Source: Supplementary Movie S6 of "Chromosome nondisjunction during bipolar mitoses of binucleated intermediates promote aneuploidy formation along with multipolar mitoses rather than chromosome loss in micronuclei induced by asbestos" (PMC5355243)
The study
The authors expose cultured human bronchial epithelial (HBEC) and mesothelial (MeT5A) cells to asbestos, follow their divisions by long-term live imaging, then fix the same cells and count chromosomes 8 and 12 by fluorescence in situ hybridization (FISH). They ask how asbestos affects cell division and chromosome number.

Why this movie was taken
It follows a binucleated (two-nucleus) HBEC cell through mitosis, as an example whose daughters could be traced and assayed by FISH. Cells stably express H2B-GFP, which labels chromatin (green), over differential interference contrast (DIC, grey). Treatment is presumably chrysotile asbestos, 2 µg/cm², added just before imaging and not washed out. Single panel, 20x objective; HBEC cells were imaged every 10 min. No clock or scale bar is evident in the frames supplied. FISH signals are not part of the live imaging.

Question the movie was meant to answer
How does a binucleated cell go through mitosis, and how are its chromatin and cytoplasm divided among its daughters?

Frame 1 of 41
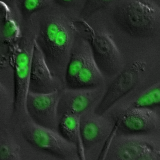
These bronchial epithelial cells form a loose, flat sheet, and several carry two nuclei, the condition whose inheritance the experiment is probing. In a normal cycle, a cell copies one genome, dissolves its nuclear envelope, aligns the chromosomes on a bipolar spindle and cleaves between the separated sets. A binucleated cell enters with two nuclei and usually, from other work, twice the normal centrosomes. Both chromosome sets may then merge on one spindle, giving two mononucleated daughters with doubled genomes, or extra poles may split them unevenly among more daughters. Asbestos can produce such cells by obstructing cytokinesis, but this frame cannot show how these arose, nor clearly identify fibres.

At least three cells, near the centre, above it and to its left, hold paired nuclei of similar size lying close together or overlapping. The central pair sits within what looks like a single cytoplasm, with no boundary between the nuclei. All of these are in interphase: H2B-GFP fills smooth-edged nuclei, nucleoli exclude it as dark spots, and the cells remain spread. Neighbours range from bright to almost unlabelled, which probably reflects differing reporter expression, so brightness alone cannot rank DNA content between cells. No cell is clearly in mitosis yet.

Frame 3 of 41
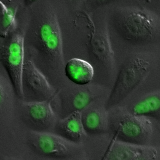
The central binucleated cell has entered mitosis, and its two nuclei have done so together. It rounded up first, drawing in its spread edges while both nuclei were still separate and smooth-edged; within the next frame, about 10 min, their outlines disappeared and H2B-GFP condensed into one irregular, lumpy mass. That fits prometaphase: Cdk1–cyclin B, active throughout one cytoplasm, probably drove both envelopes to break down at nearly the same time. Rounding as a single body also supports the earlier reading that the pair shared one cell.

With the envelopes gone, nothing keeps the two chromosome sets apart, and they can no longer be told apart here. Microtubules are presumably capturing them now, but the mass is not yet a plate, so the number of spindle poles remains open. Rounding, probably powered by cortical actomyosin and osmotic pressure, gives the spindle room. The other binucleated cells stay flat with nucleoli visible, so two nuclei alone do not set the timing of entry.

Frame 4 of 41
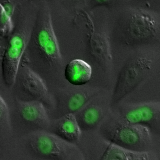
The dividing cell is pulling its pooled chromosomes into order, and the arrangement suggests more than two spindle poles. In about 10 min the lumpy H2B-GFP mass has tightened into a three-armed, Y-like figure: two arms form a bent bar and a shorter, dimmer one juts from its middle. On a bipolar spindle, balanced pulling on sister kinetochores gathers chromosomes into one plate, seen edge-on as a bar. With three poles, a plate forms between each pair and the plates meet as a Y, so this cell is probably building a tripolar spindle from extra centrosomes. Without labelled poles, the third arm could still be chromosomes late to align, or a tilted plate. No sets have separated, so the spindle checkpoint is probably still holding back anaphase.

The cell has become rounder, as its cortex stays tense. The neighbouring binucleated cells shift position and shape but keep intact nuclei with nucleoli, so they remain in interphase.

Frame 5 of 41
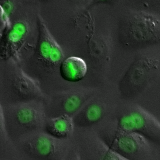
The dividing cell has gathered nearly all its chromosomes from both nuclei into one metaphase plate. Over about 10 min the third H2B-GFP arm has collapsed into a single, slightly bent bar across the round cell, as expected of a plate seen edge-on between two opposed poles. A faint speck of chromatin remains off the plate on the side where that arm was, so congression is not complete. This weakens the tripolar reading: the Y was either a passing multipolar stage or chromosomes that had not yet aligned.

If this cell has extra centrosomes, they have probably been drawn into two groups; in other cells, the minus-end motor HSET (KIFC1) and dynein help do this. Such clustering restores bipolarity, but passing through a multipolar shape can leave single kinetochores attached to both poles, a fault the checkpoint does not detect [PMC2719800]. A third plate tilted out of view also remains possible. The sister sets have not separated, so anaphase has not visibly begun.

The neighbouring binucleated cells crawl, carrying their paired nuclei along, but remain in interphase.

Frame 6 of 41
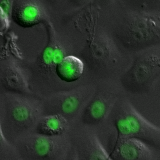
The dividing cell still has not separated its chromosomes, and its single plate has not held a steady edge-on view. The H2B-GFP bar has become a shorter, ragged mass with a diffuse haze towards one side, while the cell stays round with no furrow. The spindle has probably tilted or rolled, so the plate is now seen obliquely and partly out of focus. Alternatively, pole clustering is incomplete and chromosomes are being pulled out of line again, so the bipolar reading from the last frame is less secure. The absence of two separating sets argues against visible anaphase.

The binucleated cell to the upper left has retracted and thickened while moving quickly, and now lies just above with its two nuclei overlapping. It remains in interphase: nucleoli still show inside smooth-edged nuclei, and its H2B-GFP has not condensed into chromosomes. Its rounding therefore looks like fast migration or loss of adhesion rather than mitotic entry. The neighbouring binucleated cell, also in interphase, has moved against the dividing one.

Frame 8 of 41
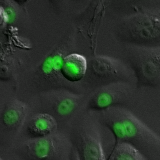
The dividing cell has drawn its pooled chromosomes back into a single compact plate and still has not separated them. Over about 20 min the ragged H2B-GFP mass became a thick bar, then a slightly curved, denser one, its long axis turning by roughly 30 degrees, nearly all in the last 10 min. Return of the plate favours tilting, or chromosomes still congressing, over lasting multipolar disorder. The turn probably reflects dynein at the cortex pulling on astral microtubules. Even so, a bar cannot exclude a third pole above or below the focal plane.

About 50–60 min have passed since the envelopes broke down. A few unattached kinetochores among twice the usual chromosomes could keep the checkpoint active, but the cause of the wait is not visible. The cell remains rounded, with no furrow.

The bright, thick binucleated cell has crawled out of view. The adjacent binucleated cell keeps its nucleoli, still in interphase.

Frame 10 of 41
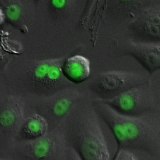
The dividing cell is still rounded and uncleaved, and its metaphase plate has probably rolled from edge-on towards face-on. Over about 20 min the dense H2B-GFP bar widened, gaining a diffuse flank, and then became a round, mottled, dimmer patch. A plate seen face-on would look like this, because the same chromatin spreads over more area with less depth along the line of sight. Cortical pulling on a spindle only loosely held in a round cell could turn it this way.

Two alternatives remain. Chromosomes may have lost alignment, through unstable pole clustering or strained sister cohesion during the delay, or anaphase may have begun along the viewing axis, one set hiding the other. The lack of a furrow gives the last no support but cannot exclude its start.

About 70–80 min have passed since envelope breakdown, so a continuing checkpoint delay seems likely. The adjacent binucleated cell, whose nuclei have moved slightly away, keeps its nucleoli and remains in interphase.

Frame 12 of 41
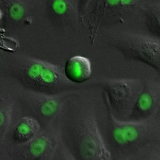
The dividing cell has brought its pooled chromosomes back into one edge-on metaphase plate, so it had not entered anaphase when the chromatin looked round and mottled. Sister separation is not reversible, and two sets parting along the viewing axis would not have re-formed a single bar; that alternative can be dropped. The H2B-GFP patch narrowed to a thick bar within about 10 min, then to a tighter one at nearly the same angle. Spindle rolling explains this most simply. Temporary misalignment is still possible, but widespread loss of sister cohesion is now unlikely, since separated chromatids seldom regather so neatly.

A small, separate speck of H2B-GFP sits off the plate on the flank facing the binucleated neighbour, probably a chromosome or two that have not congressed, although a broken fragment would look the same. One such chromosome can be enough to hold the checkpoint, so it offers a visible candidate for the delay. About 90–100 min after envelope breakdown, the cell remains round and unfurrowed, so APC/C is probably still restrained. A repeatedly recovered single plate favours two dominant poles, though poles remain unseen. The neighbouring binucleated cell moves farther away, still in interphase.

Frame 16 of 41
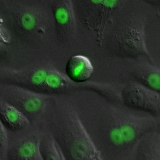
The dividing cell is still holding its pooled chromosomes at metaphase while its spindle swings, and a few pieces of chromatin remain off the plate. The H2B-GFP plate first leaned about 20 degrees one way, then looked broad and ragged, and over the last 20 min swung back past its starting angle to lean roughly 35–40 degrees the other way. Because the plate turns largely as one piece, the chromosomes from both nuclei are probably tied to a single, mainly bipolar spindle. A reversing swing suggests that dynein pulling on astral microtubules has not settled on a lasting axis, although the whole round cell could also be rotating.

A small H2B-GFP speck stood well clear of the plate, on the side away from the binucleated neighbour, through three successive frames, and a fainter one appeared at times on the other side. These are probably unaligned chromosomes held near the poles, or fragments lacking a working kinetochore. Unaligned chromosomes would explain why, about 130–140 min after envelope breakdown, there are still no separated sets and no furrow. Long pulling can fatigue sister cohesion in other cells, but the plate itself remains compact. The neighbouring binucleated cell has edged back towards it and remains in interphase, nucleoli intact.

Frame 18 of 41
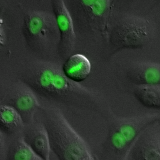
The dividing cell holds most chromosomes from both nuclei in a tighter, clearly edge-on metaphase plate, but small pieces of chromatin still lie outside it. Over about 20 min the H2B-GFP bar lengthened slightly while staying narrow, and swung roughly 30 degrees further in the same direction, more than 20 of them in the first 10 min, so the spindle is slowing and may be settling on an axis. A long, thin bar fits two dominant poles in the plane of view, although a slight step along it could mean a warped plate or crowding of the doubled chromosome number.

Two specks stood off the plate on its upper flank 10 min ago and one remains there now. They are probably unaligned chromosomes near a pole, or acentric fragments. Kinetochores on them could still be signalling to the checkpoint, which fits the absence of separation or a furrow about 150–160 min after envelope breakdown. If they never join the plate, both sisters could be delivered to one daughter.

The neighbouring binucleated cell has crept up against the round cell, its nuclei still in interphase.

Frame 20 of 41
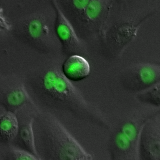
The dividing cell still holds its pooled chromosomes together at metaphase, and its plate has probably tipped out of edge-on view again. In the first 10 min the H2B-GFP bar stayed narrow and turned back a few degrees; in the next 10 min it became shorter, broader and hazy-edged while keeping nearly the same lean. The spindle thus seems to have slowed its swing within the plane of view but not its tilt, so my suggestion that it was settling on an axis was only partly right.

A distinct speck of H2B-GFP now lies off the plate on its lower flank, opposite the earlier ones. Either a different chromosome is unaligned towards the other pole, or tilting has brought one into focus. Chromatin outside the plate so late makes incomplete congression a better-supported reason for the delay than it was earlier.

The broadening could also be early anaphase. No gap divides the chromatin into two sets, and the cell is still rounded without a furrow, so anaphase is not shown; the same broadening reversed earlier. About 170–180 min after envelope breakdown, APC/C is probably still restrained. The binucleated cell beside it keeps its nucleoli, still in interphase.

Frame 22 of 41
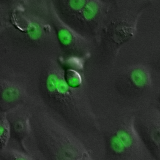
The dividing cell has finally passed into anaphase and is splitting its cytoplasm, with the division axis tilted steeply out of the focal plane. In the first 10 min the H2B-GFP plate gave way to a sharp bar near one side and a dimmer patch beside it, probably the sister set lying out of focus, while the cortex threw out blebs on both flanks. By the next frame a smaller, smooth round cell has pinched off with compact chromatin at its far end, beside a blurred, blebbed body with diffuse signal.

The sharp set first carried a small spur of chromatin pointing away from its sister, on the side where a speck lay off the plate just before. It probably marks chromatin that never aligned and was swept into this daughter, which could leave the two with unequal chromosome numbers.

APC/C was probably released about 180 min after envelope breakdown, letting separase cut cohesin; RhoA-driven actomyosin then presumably closed the furrow. Blebbing is common in late anaphase as cortical pressure is vented.

The sharp daughter looks well under half the parent's volume, which hints at unequal or three-way division. Focus hides the second body's size and chromatin, so neither an even split nor a third daughter can be settled yet.

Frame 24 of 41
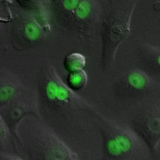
The binucleated cell's division now looks mainly two-way, with its cytoplasm shared fairly evenly. Blebbing has stopped: the blurred body smoothed within about 10 min and rounded into a daughter about as wide as its sister by the next frame. The sister has also widened, so that, taken as a sphere, it now accounts for nearly half the parent's volume rather than about a quarter. Its earlier small size was probably focus, or cytoplasm still shifting between the halves while the furrow was open. A third daughter hidden above or below is less likely, but not excluded.

Each daughter carries one H2B-GFP mass, so the two parental nuclei probably pooled their chromosomes and delivered them to two poles. One mass is compact and bright; the other is dimmer and blurred, lying towards the sister. Depth could explain that difference, so equal chromosome segregation is not shown, nor is a chromatin bridge ruled out.

The daughters remain round and touching, without clear nuclear re-formation or respreading. Their cortices have probably relaxed from late-anaphase pressure, while a midbody may still join them. The adjacent binucleated cell stays in interphase.

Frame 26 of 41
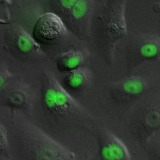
The binucleated cell's two daughters are leaving mitosis: they are flattening back onto the dish and rebuilding one nucleus each. Their round, dark-edged bodies gave way to low, granular, spreading margins, the lower daughter going first and the upper following about 10 min later. As Cdk1 activity falls, cortical tension relaxes and adhesions re-form. Each H2B-GFP mass has widened and dimmed, as expected when chromosomes decondense inside a new envelope, although nucleoli are not yet clear.

With both daughters now in focus, their chromatin masses match within about 3% in area and 2% in total signal, so the earlier dimness was mainly depth. This supports a roughly even two-way split of the pooled genomes, making each daughter probably near-tetraploid. Gain or loss of a few chromosomes among some 92 would not show at this precision.

The upper mass carries a small, dimmer bud at one end, present since it came into focus. It could be a chromosome that lagged or never aligned and rejoined late, or a tilted, irregular part of the main set. No chromatin bridge is visible; a small refractile spot between the daughters may be the midbody. No third daughter has emerged.

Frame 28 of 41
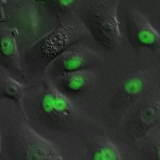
The two daughters are settling into early G1, each rebuilding one nucleus as it respreads. Over about 20 min both H2B-GFP masses have grown larger, dimmer and smoother-edged, as nuclear import and chromatin decondensation would produce. Faint dark spots in them may be nucleoli restarting, but they are less distinct than in the neighbours. The upper nucleus's dimmer bud has brightened and merged with it, yet still projects as a pointed corner, so the outline is concave on one side. Late-joining chromosomes enclosed as a lobe would do this, as would uneven envelope growth over a single set. No separate micronucleus is resolved, though a small one could be missed.

The daughters now extend thin, broad margins, with a cleft between them, which supports two separate cytoplasms. The possible midbody spot is no longer clearly between them, so abscission cannot be judged.

Just above, a rounded, granular cell with little or no reporter has flattened against them, mostly within the first 10 min. It remains one body, and without an H2B-GFP signal, its rounding cannot be linked to mitosis.

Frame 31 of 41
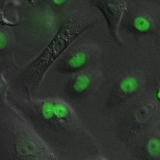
The two daughters are continuing into early G1 as separate, mononucleated cells and are beginning to move apart. Their nuclei have drawn slightly farther from each other over about 30 min, while each daughter pushes a thin, curved margin away from the granular cell beside them, probably by Rac-driven actin assembly. Both H2B-GFP nuclei have grown modestly and become more oval, the lower one more clearly. The upper one keeps a tapered, uneven end, so its re-formation is not quite complete. They are roughly as large as neighbouring single nuclei, but this does not argue against near-tetraploidy: young nuclei are still importing protein and expanding, and the neighbours' ploidy is unknown. A thin intercellular bridge could also go unseen.

The granular, unlabelled cell has stretched into a spindle shape and now shows what looks like a nucleus with a nucleolus, so it is in interphase. The adjacent binucleated cell has pulled in its upper edge, its two nuclei still paired.

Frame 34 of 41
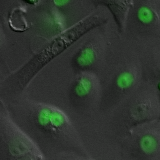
The two daughters are separating as independent cells, each carrying a single nucleus through early G1. Their nuclei barely parted at first, then moved apart more quickly, ending roughly 30% farther apart than 30 min ago. The lower daughter now has a distinct curved margin facing its sister. Crawling in different directions probably drives this. It makes a shared cytoplasm unlikely, though a thin bridge could still trail between them.

The upper nucleus has rounded its tapered end but keeps a shallow notch, so its envelope is probably still smoothing, without a detached fragment. The lower one has gained a thin, straight line across it for at least 10 min. This could be a nuclear fold or a fibre lying over the cell, and the contrast cannot decide between them. Size and brightness remain similar, consistent with a broadly even split, but exact chromosome numbers need FISH.

The adjacent binucleated cell has crawled away with its nuclei still pressed together, while the unlabelled cell keeps elongating.

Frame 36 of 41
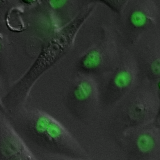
The two daughters are advancing through early G1 as mononucleated cells, and the upper one is now rebuilding nucleoli more visibly. Several small dark spots have sharpened within its H2B-GFP nucleus, as expected when resumed rRNA synthesis assembles nucleoli that exclude chromatin; several small ones may later fuse. Its notch has become shallower, so the former bud is being taken into the main outline. The nuclei have moved about 10% farther apart, at an even pace, roughly half as fast as in the preceding half hour.

The lower nucleus keeps its straight line, which travels with it. That favours a fold or an attached fibre over one lying loose, but does not identify it.

The adjacent binucleated cell's nuclei turn together by roughly 15–20 degrees, probably coupled through shared cytoskeleton, with nucleoli intact. The unlabelled cell narrows as it elongates; a second outline beside its nucleus could be another nucleus or a vacuole.

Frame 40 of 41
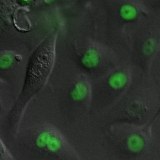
The two daughters remain separate, mononucleated cells about three hours after anaphase. Their nuclei have drawn only about 7% farther apart in 40 min, so they now part slowly. The upper daughter spreads a thin, ruffled margin away from its sister, probably by renewed actin assembly. Its nucleus is still uneven, with nucleoli no clearer than before, so the earlier sharpening may have been partly focus. In the lower nucleus, the straight line has shortened to a segment at an indented edge. A relaxing fold would do this, but so would a fibre partly leaving focus.

Each daughter's single nucleus fits pooling of both parental genomes and a largely two-way division. Equal chromosome numbers remain untested here.

The binucleated neighbour crawls farther away, its nuclei moving as a pair with nucleoli intact. The unlabelled cell has stopped elongating: it pulls in its long upper process while its body thickens, as a migrating cell does when its rear detaches and contracts.

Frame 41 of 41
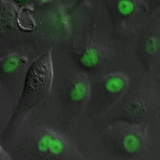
The two daughters end the movie as separate, mononucleated G1 cells, with almost no change in the distance between their nuclei over the last 10 min. The line across the lower nucleus has lengthened again, so its earlier shortening was probably focus or tilt rather than a relaxing fold; a persistent fold or a fibre remains possible. Fine streaks now fan over the top of the upper daughter's nucleus and into its thin margin, perhaps membrane ruffles or actin bundles pressing on a still uneven nucleus. The upper nucleus is now about 12% larger, with about 12% more total H2B-GFP. Since the two matched within 2% when they re-formed, later growth or histone supply explains this better than unequal segregation.

The unlabelled cell keeps pulling in its upper process and shifts its granular body away from it, supporting rear detachment and contraction. The binucleated neighbour keeps both nuclei paired and has not entered mitosis in view.

Overall, the dividing cell pooled two nuclei, waited about three hours in mitosis with small pieces of chromatin off its plate, and shared bulk chromatin and cytoplasm roughly evenly between two visible daughters. A few chromosomes could still have gone to the wrong side, which only FISH can test.

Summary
Two nuclei sharing one cytoplasm also share its cell-cycle controls, so they can enter mitosis together and place both chromosome sets on one spindle. The binucleated bronchial cell began flat and in interphase (0 min), rounded, and by about 20 min had lost both nuclear outlines and condensed its H2B-GFP chromatin into one mass. A Y-shaped figure at 30 min collapsed into a single plate at 40 min, leaving a speck of chromatin outside it. Over the next 2.5 hours or so the plate turned and repeatedly lost and regained its edge-on view without separating, while small H2B-GFP specks reappeared off it on both sides, probably unaligned chromosomes that kept the spindle checkpoint active. Anaphase began around 200 min, about three hours after envelope breakdown, with a small spur on one chromosome set; by 210 min the blebbing cell was cleaving. By 230 min two round daughters of similar width were visible. They flattened by 250 min, each re-forming one nucleus, the upper one with a small bud that was later taken into its outline, and crawled apart as mononucleated cells until 400 min. A binucleated neighbour stayed in interphase while in view.

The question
The movie answers this partly. Two nuclei entered mitosis together (frames 1–3), pooled their chromatin into one plate (frames 5, 8, 12 and 18), and delivered it to two visible daughters, each with a single nucleus and a roughly similar share of cytoplasm (frames 22–28, 41). Total H2B-GFP matched within about 2% when both nuclei came into focus (frames 25–26). Binucleation was therefore not inherited here. If both parental nuclei were diploid and had replicated, each daughter would be near-tetraploid. Equal shares of bulk chromatin do not mean equal chromosome numbers: off-plate specks were present up to the frame before anaphase (frames 5, 12–18, 20), so a few chromosomes may have gone to one side. The study's supplement list describes movie S6, probably this one, as a binucleated cell producing aneuploidy from bipolar mitosis, which fits, but the live images cannot count chromosomes. The pole number is inferred, because spindles are unlabelled and anaphase was tilted out of focus. One cell without an untreated comparison cannot show an asbestos effect.

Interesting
1. The Y-shaped chromatin became one plate within 10 min (frames 4–5), whereas in the study's multipolar example (movie S5) a similar figure persisted until a three-way anaphase. Extra centrosomes may have clustered after a multipolar stage, which in colorectal cancer cells is associated with merotelic attachments [PMC2719800]; late alignment is the alternative. Confidence is low to moderate. Image labelled centrosomes and tubulin in 3D, with and without HSET inhibition.

2. Small pieces of chromatin stayed off the plate during a three-hour mitosis in which the plate swung and reversed (frames 5–20). In the study's normal mitosis (movie S1), sets separated three frames after condensation, about 30 min at the same interval, with no off-plate specks. The delay, turning and specks are clear; that the specks are whole chromosomes near the poles, rather than fragments, and that they caused the delay, are guesses. Light-induced stress or fibres could also contribute. Label centromeres and Mad2, add an Mps1 inhibitor, and compare untreated binucleated and mononucleated cells at lower light dose.

3. A straight line crossed one daughter nucleus from frame 33 to the end, in transmitted light but without a clear matching line in H2B-GFP; a shorter, fainter one crossed a nucleus of another binucleated cell (frames 21–24). Either could be a fibre on the cell or a fold of the surface or envelope. Confidence that the daughter's line is real is moderate to high, but its identity is unknown. Use lamin staining, confocal reflectance and correlative electron microscopy.

